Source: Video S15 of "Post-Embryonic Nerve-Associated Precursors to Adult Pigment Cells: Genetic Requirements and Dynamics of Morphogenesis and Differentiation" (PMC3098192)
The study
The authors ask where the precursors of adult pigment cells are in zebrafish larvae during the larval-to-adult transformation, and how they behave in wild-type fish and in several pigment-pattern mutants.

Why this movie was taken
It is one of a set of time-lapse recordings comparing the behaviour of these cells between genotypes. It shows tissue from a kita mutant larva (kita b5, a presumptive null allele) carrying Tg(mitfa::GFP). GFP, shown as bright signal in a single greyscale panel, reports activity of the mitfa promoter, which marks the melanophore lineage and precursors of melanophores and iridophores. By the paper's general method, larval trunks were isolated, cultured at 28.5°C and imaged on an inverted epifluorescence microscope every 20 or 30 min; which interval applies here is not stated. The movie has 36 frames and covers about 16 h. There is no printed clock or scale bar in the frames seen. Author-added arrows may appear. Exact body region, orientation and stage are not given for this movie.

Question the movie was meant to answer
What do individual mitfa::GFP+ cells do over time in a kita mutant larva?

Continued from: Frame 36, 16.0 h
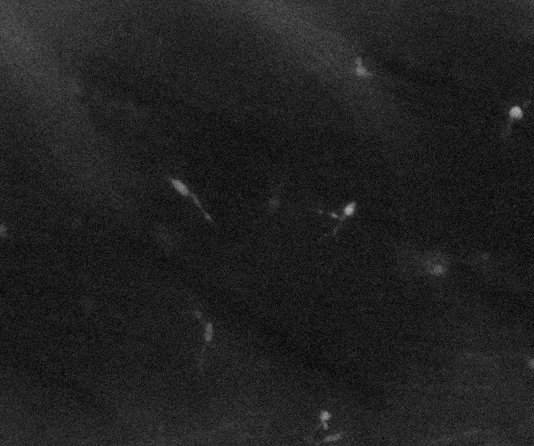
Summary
In this kita mutant, mitfa::GFP+ precursors behave as single migratory cells whose survival is insecure. At 0.0 h they sit well apart, mostly as small spindles with fine processes. They extend, branch and withdraw these processes, and some bodies move within the first hour. A recurring step is visible at 2.7, 5.0, 15.1 and 16.0 h: a process is laid down, the rear is withdrawn, and the body moves into the process, probably by contraction against a gripped tip. Direction often reverses. The central cell's ends compete from about 7.8 to 12.3 h, and it finishes near where it began, whereas the lower spindle and the far-edge cell's dim neighbour each travel several body lengths.

Four cells are probably lost by death, most likely apoptosis. The first, already compact at 0.0 h, vanishes between 3.7 and 4.1 h. The brightest cell fragments by 5.5 h and a beaded spindle collapses by 5.9 h; both lose their main signal between 10.1 and 10.5 h, and the spindle's last fragment has almost faded by 11.4 h. A cell near the border of the imaged area condenses by 7.3 h and disappears between 12.3 and 12.8 h. Survivors still crawl at 16.0 h.

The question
The movie partly answers the question. It shows clearly that individual precursors without Kita extend processes, reverse polarity and migrate, while several collapse and disappear. No clear division was seen. Motility is best shown at 2.7, 5.0 and 12.3–16.0 h. Death is best shown at 4.1 h (empty site at the arrow), 5.5–8.7 h (collapse and fragmentation), and 10.5 and 12.8 h (abrupt loss).

No death marker is present, so apoptosis is inferred from shape, lack of recovery and GFP loss. It fits younger kit-mutant larvae, where melanophores with fragmented DNA are more common than in wild type and early caspase inhibition saves some (PMC3664566). Some cells cross the field border or change focus. The authors also mark a dying cell in an erbb3b mutant (Video S13), which forms a similar bright, fragmented cluster, so this course is not unique to kita. Without matched wild-type data, the movie cannot show that missing Kita caused the deaths, slowed migration or reduced division.

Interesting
1. *Corpses persist for a similar time, then vanish abruptly.* In the three cells whose collapse was seen, the main body lasted about four to five hours, kept most of its GFP, and was lost within one frame interval. This could mean late membrane rupture or sudden phagocytic degradation after a fairly regular delay. I am confident of the timing but not the mechanism; two bodies vanished in the same interval, so a shared disturbance is possible. Imaging labelled macrophages with a caspase reporter and a membrane-integrity dye would test it.

2. *Cells that died had scarcely moved their bodies.* The three dying cells visible from the start ended the first five hours less than half a body length from where they began, although two were still remodelling their processes; six survivors moved roughly one to three body lengths. Failure to translocate may expose cells to death, or may be an early sign that they are already failing. My confidence is low: few cells were followed, and the fourth dying cell can be seen only after it enters the field. Tracking many cells per genotype, blocking caspases and restoring Kita in single cells would test it.

3. *Beaded processes often become paths for the cell body.* Beads may be cytoplasm entering a thin process held at adhesions, so beading alone is a poor sign of death. I am fairly sure of the association, less of the mechanism. Imaging actin, membrane and adhesion reporters while inhibiting myosin would test it.

